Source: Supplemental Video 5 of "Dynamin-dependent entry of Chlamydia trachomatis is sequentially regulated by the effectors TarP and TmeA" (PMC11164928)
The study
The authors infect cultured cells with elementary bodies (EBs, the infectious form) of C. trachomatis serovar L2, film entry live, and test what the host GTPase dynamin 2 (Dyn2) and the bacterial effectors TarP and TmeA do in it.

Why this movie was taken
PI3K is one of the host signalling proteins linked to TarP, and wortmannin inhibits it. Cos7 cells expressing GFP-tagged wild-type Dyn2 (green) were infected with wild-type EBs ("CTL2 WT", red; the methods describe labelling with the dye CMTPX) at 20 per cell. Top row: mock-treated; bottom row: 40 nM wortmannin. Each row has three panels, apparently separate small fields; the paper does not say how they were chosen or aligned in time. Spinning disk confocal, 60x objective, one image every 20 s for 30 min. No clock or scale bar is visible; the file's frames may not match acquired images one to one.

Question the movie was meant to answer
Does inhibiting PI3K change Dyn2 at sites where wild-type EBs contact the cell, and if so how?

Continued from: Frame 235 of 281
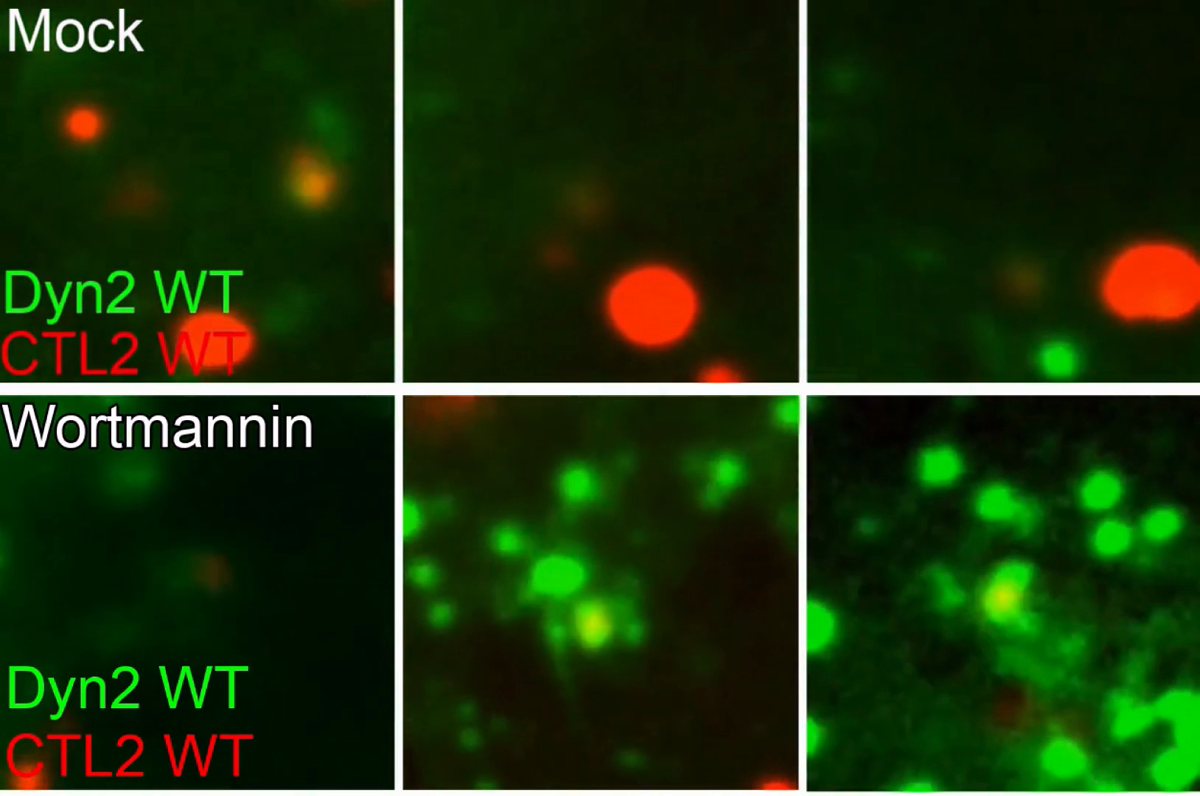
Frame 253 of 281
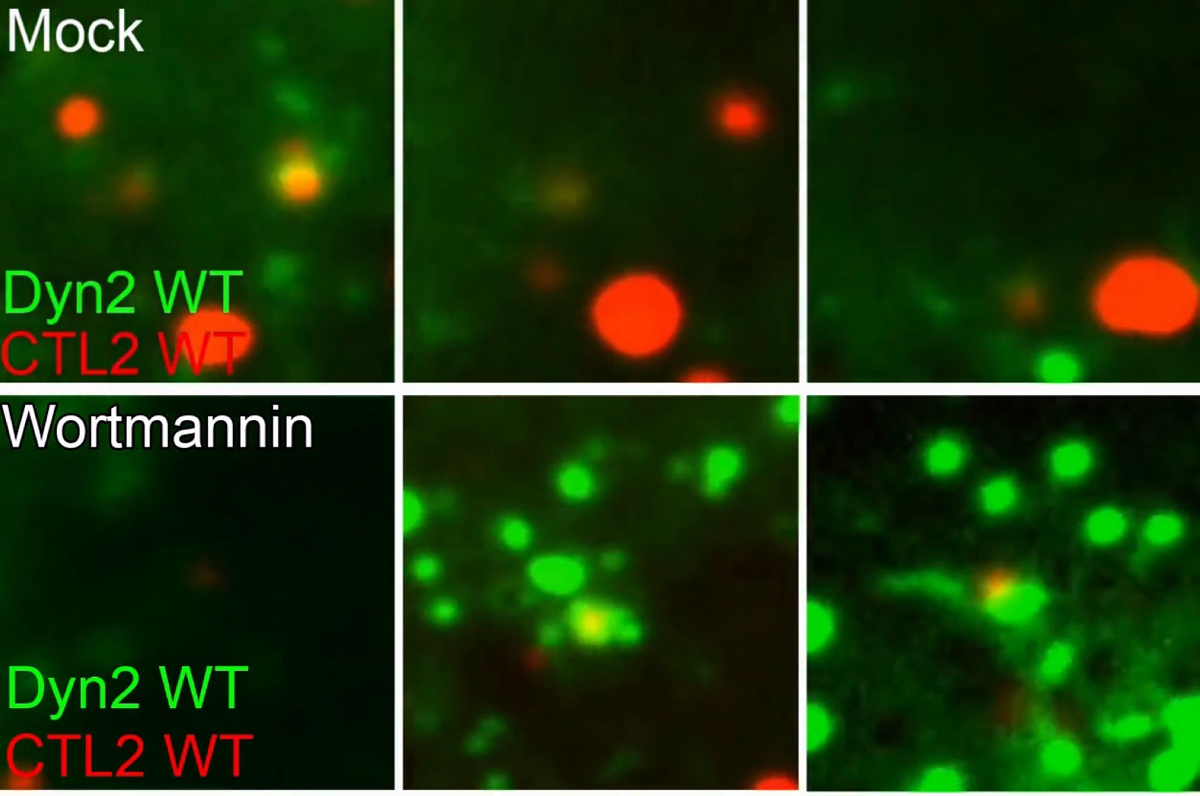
With PI3K inhibited, the third field's cell remodels its Dyn2 again instead of clearing it, nearly 20 minutes after onset if the file spans 30 minutes evenly. From about frame 244, the Dyn2 overlapping the EB redistributes into a tapering strand on one side, then by frame 250 a dense patch on the other, leaving the EB between them. Neighbouring clusters stay much the same, so this is probably true reorganisation, perhaps a Dyn2-coated tubule drawn from EB-associated membrane plus renewed assembly or a merging vesicle.

The middle field's cell loses the thin strands while a compact Dyn2 core with small side puncta stays on its EB, almost 16 minutes after onset. The first field's dim EB remains cleared.

Among mock cells, the first field's EB still carries Dyn2 more than seven minutes after onset, and both signals brighten by frame 253, with the dim second EB signal still beside it. Focus may contribute, but lingering Dyn2 is not unique to wortmannin; the contrast lies in amount and duration.

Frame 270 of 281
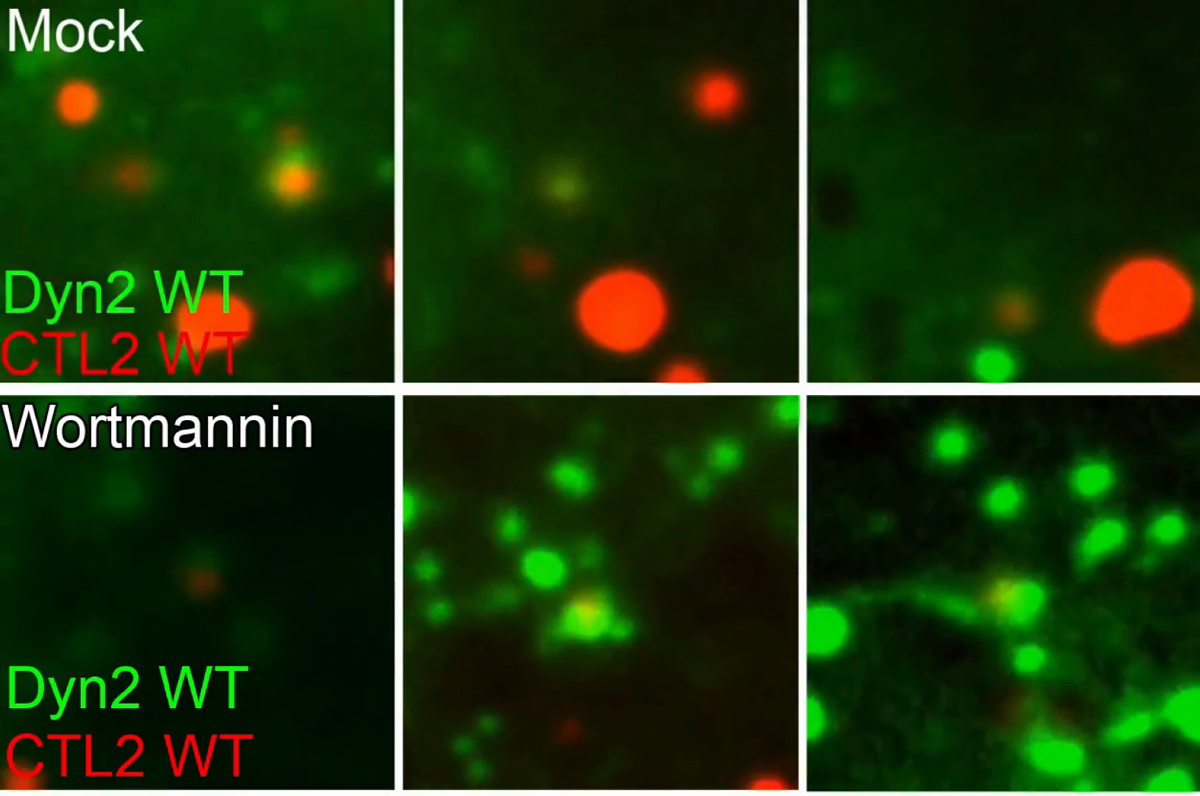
With PI3K inhibited, the third field's cell draws its EB-associated Dyn2 strand out toward a distant cluster while the dense patch on the EB's other side compacts. From about frame 259 the strand lengthens and thins until its tip nears that cluster, and the patch rounds into a smaller spot still pressed against the EB, over 21 minutes after onset if the file spans 30 minutes evenly. Neighbouring clusters stay bright, which favours a Dyn2-coated tubule being pulled out, perhaps by motors or actin, without final severing.

The middle field's EB still sits in a ragged Dyn2 patch after about 17 minutes, slightly weaker by frame 270, though nearby puncta soften too.

In the first field, weak Dyn2 returns to the dim EB around frames 259 to 261 and is gone by 270, while a neighbouring patch does not brighten. A passing vesicle or a brief second assembly could explain it.

In the first mock field, Dyn2 lingers on and beside its EB, brightest near frame 255 and dimmer by frame 270, still well above the bright neighbour that remains bare.

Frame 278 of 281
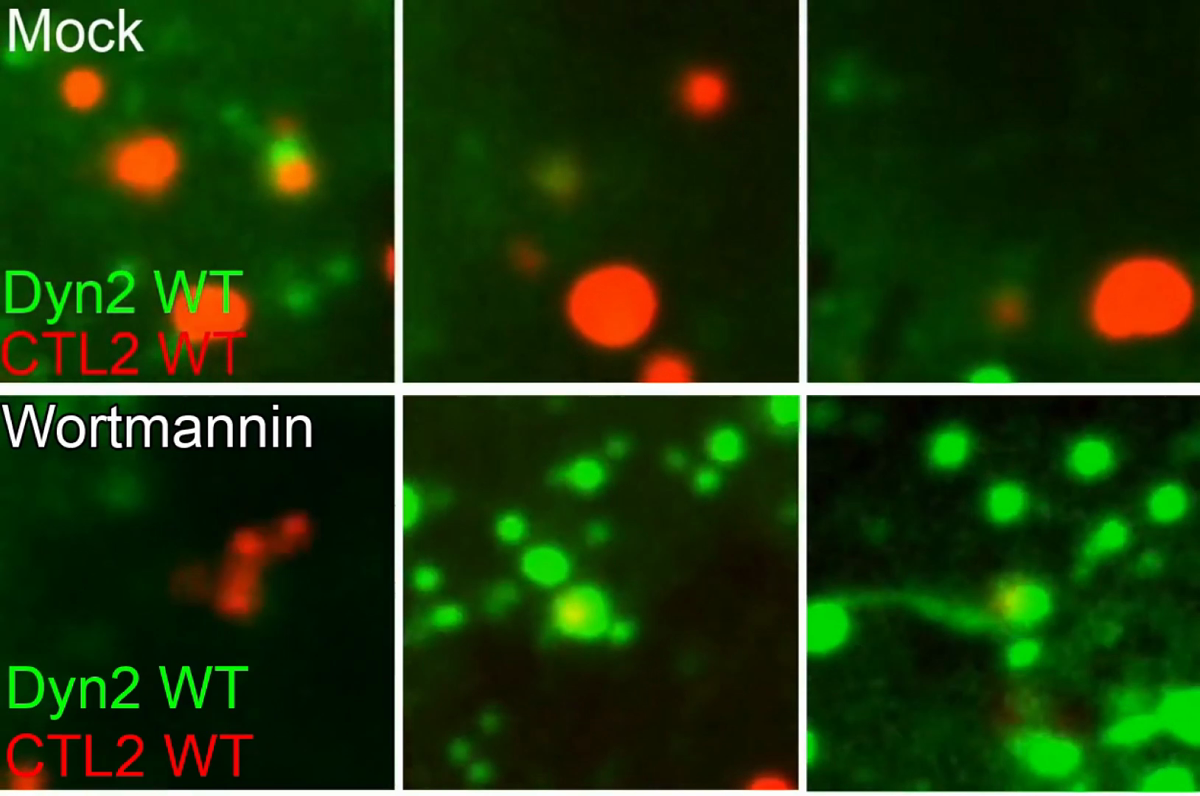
With PI3K inhibited, the host cells still hold Dyn2 at two of their three responding EBs as the movie nears its end, about 18 and 22 minutes after onset if the file spans 30 minutes evenly. In the middle wortmannin field, the ragged patch draws into a compact, rounded mass around the EB. Neighbouring puncta sharpen too, so focus may add brightness, but the lost fringe suggests Dyn2-bound membrane consolidating rather than clearing. In the third, the strand persists, with its tip now seeming to touch the distant cluster, so the probable tubule has not visibly severed.

In the first mock field, Dyn2 resolves into a bright cap between its EB and the dim second EB signal about ten minutes after onset, so a mock cell too can hold or regain Dyn2 at an entry site, perhaps because two EBs share it.

A labelled chain, probably clumped EBs, reaches the first wortmannin field without Dyn2, too recently to judge. Overall, wortmannin permits recruitment but is associated with larger, longer-lasting Dyn2 at some EBs; these few sites cannot establish cause.

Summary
Host cells gather Dyn2 at individual bound EBs, probably where bacterial effectors drive actin assembly and membrane remodelling. Times assume the 281 frames span 30 minutes evenly and are good to roughly 10%. EBs first bind without visible Dyn2. It then builds from one side, usually within about a minute.

In mock cells, four EBs responded. Dyn2 was nearly lost within roughly one to two minutes at three: the third field by about 10 minutes, the first by 14 and the middle by 22. At the fourth, in the first field from about 19.5 minutes, it shrank over 3.5 minutes to about a quarter of its peak, then partly returned beside a dim second EB signal and was still there at the end. A probable EB clump in the middle field also gained and lost edge Dyn2 (frames 96–132).

With wortmannin, three EBs responded, from about 6.5 minutes (third field, faint at first), 11 (middle) and 20.5 (first). The first lost nearly all its Dyn2 within about 4.5 minutes, with a brief weak return. The other two kept theirs for about 22 and 18 minutes, repeatedly changing shape; the middle mass spread before losing about 40% of its signal. EBs often dimmed as Dyn2 left. Shared focus shifts dim mock EBs too, so the movie does not prove entry or membrane scission.

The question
Partly. PI3K inhibition does not prevent Dyn2 recruitment: all three wortmannin fields show it (frames 86, 117, 206). The visible effect is variable amount and duration. Two of three wortmannin EBs carried large, persistent Dyn2 patches (frames 104, 168, 278), whereas three of four mock EBs lost most of theirs quickly (frames 95, 129, 203). Untreated cells in the paper's Rac-inhibitor movie (Supplemental Video 4) also show Dyn2 cycles of about two to three minutes at some EBs, although Dyn2 lingers at one.

There is overlap: one wortmannin EB cleared by frame 235, while one mock EB held Dyn2 to frame 278. PI3K activity might help closure, as it does for macropinosomes (PMC8355319). Yet in earlier work wortmannin abolished PIP3 bursts at L2 entry sites without reducing entry, because a PI3K-independent route activates Rac (PMC2279300), so slow Dyn2 release need not mean failed entry. Few selected sites, saturated signal and unknown expression prevent a causal conclusion.

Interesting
1. With wortmannin, a long Dyn2-bearing strand runs from the third field's EB toward a distant cluster (frames 253–278). It could be a membrane tubule that fails to sever, or an endosomal tubule passing nearby. The strand is clear; its link to the EB is moderately certain. Wortmannin blocks both class I PI3K and Vps34 (PMC4209782), so test with a membrane marker and selective inhibitors of each.

2. Dyn2 can weaken and rebuild at the same EB: the first mock field (frames 215–278) and, with a smaller dip, the first wortmannin field (206–225). This may reflect a repeated attempt at closure, arriving vesicles, or two EBs at one site. Confidence is moderate for the mock EB and low for the other. Test with fast z-stacks and an assay separating outside from internal EBs.

3. Neighbouring EBs behave differently: in the first mock field one recruits Dyn2 while another stays bare (frames 184–278). Effector delivery or EB viability may set the trigger. The difference is clear, its cause unknown. TarP is reported to recruit Dyn2 and TmeA to promote its activation (PMC12203932), so image effector delivery or actin with Dyn2, using mutants of each.

